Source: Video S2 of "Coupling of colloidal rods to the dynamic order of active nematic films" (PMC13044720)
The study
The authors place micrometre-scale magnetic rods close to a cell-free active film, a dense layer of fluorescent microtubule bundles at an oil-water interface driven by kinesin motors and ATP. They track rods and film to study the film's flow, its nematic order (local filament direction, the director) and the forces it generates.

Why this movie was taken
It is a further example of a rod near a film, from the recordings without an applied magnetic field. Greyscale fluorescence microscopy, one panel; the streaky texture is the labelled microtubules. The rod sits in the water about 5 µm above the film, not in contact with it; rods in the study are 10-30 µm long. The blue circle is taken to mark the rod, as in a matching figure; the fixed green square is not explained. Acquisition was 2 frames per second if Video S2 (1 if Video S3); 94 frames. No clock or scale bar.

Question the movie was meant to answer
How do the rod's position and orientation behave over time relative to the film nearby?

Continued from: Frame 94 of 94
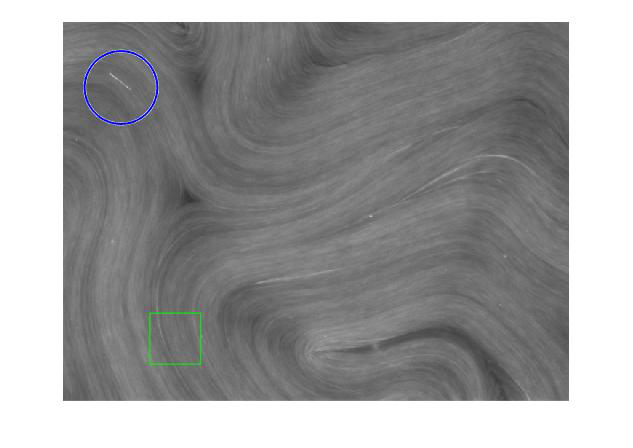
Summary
Kinesin motors burn ATP to slide microtubules past one another, so bundles extend, bend and create defect pairs. Comet-like +1/2 defects propel themselves and stir the film, while three-cornered −1/2 defects mostly drift. The rod behaved as a passenger of this flow. Times assume 2 frames per second (double them at 1).

- 0-10 s: a passing comet sheared the rod, turning it clockwise from nearly flat through vertical.
- 10-18 s: the rod stalled near a probable stagnation point, then turned back anticlockwise.
- 18-26 s: an incoming comet pushed it broadside, then carried it more lengthwise until it nearly stalled again.
- 26-40 s: another comet drove it across the film as it turned clockwise to flat and beyond.
- 40-46.5 s: a new defect pair unbound ahead, and an extending column of bundles carried the rod away.

Overall, the axis turned clockwise by a net 210° or so, with one clear reversal (and a slight one at the end), while the rod travelled about 19 of its own lengths. Elsewhere, bends became new comets and at least one pair probably annihilated.

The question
The movie answers most of this. The rod's position follows the local flow: it moves in nearly the direction of the film around it (typically within 5°) and at nearly its speed, whether close to lengthwise (frame 59), broadside (40, 71) or oblique (63). The rod is therefore not simply gliding along the bundles. Its orientation stays close to the director beneath, typically within 3° and never more than about 13°, even as that director rotates. Vorticity alone does not explain the turning: it has the wrong sense in frames 29-42 and 86-94, is too weak in 48-67 and too strong in 75-86. Vorticity plus strain, measured in the film within about a rod length, follows the rod's turning well (correlation 0.83 against 0.41 for vorticity alone) but gives only about three quarters of the total. Director-based alignment is not excluded, because rod and director stay nearly parallel and the director turns in much the same flow. The rod's identity is secure: a dark rod in a transmitted-light recording of the same field matches the bright streak throughout, and the circle trails it by one frame.

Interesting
1. Strain overrides vorticity (frames 29-42). The film near the rod rotated clockwise by roughly 30°, yet rod and bundles turned about 25° anticlockwise, because the film was stretching along a direction anticlockwise of the rod. Confidence is moderate to high for the sense, lower for the amounts. To separate strain from director alignment, the rod must start misaligned. In the study's recordings made after a magnetic field was removed, misaligned rods do turn back toward the bundles. The test is whether they turn faster than the measured strain predicts, and how this varies with rod height and length.

2. Unequal motion after unbinding (frames 80-92). The new comet ran off while its −1/2 partner moved about a sixth as far, and bundles closed the microtubule-poor seam between them. This fits self-propulsion of +1/2 defects alone, and pairs forming on walls of high bend and then parting along them, as described for other active nematics (PMC6104062). Confidence is high for the motion, moderate for the cause. Track many pairs while varying ATP, and compare seam closure with microtubule density.

3. A rigid rod that keeps pace with the film. In transmitted light its length varied by only about 1% while other bright bundles stretched and bowed, and its speed matched the film's to within about 10%, although it should lie 5 µm above. Such close coupling is plausible if the flow varies over distances much larger than that gap. Confidence in rigidity is high; the height is not visible here. A z-stack, or rods held at several heights, would show how far the film's grip reaches.

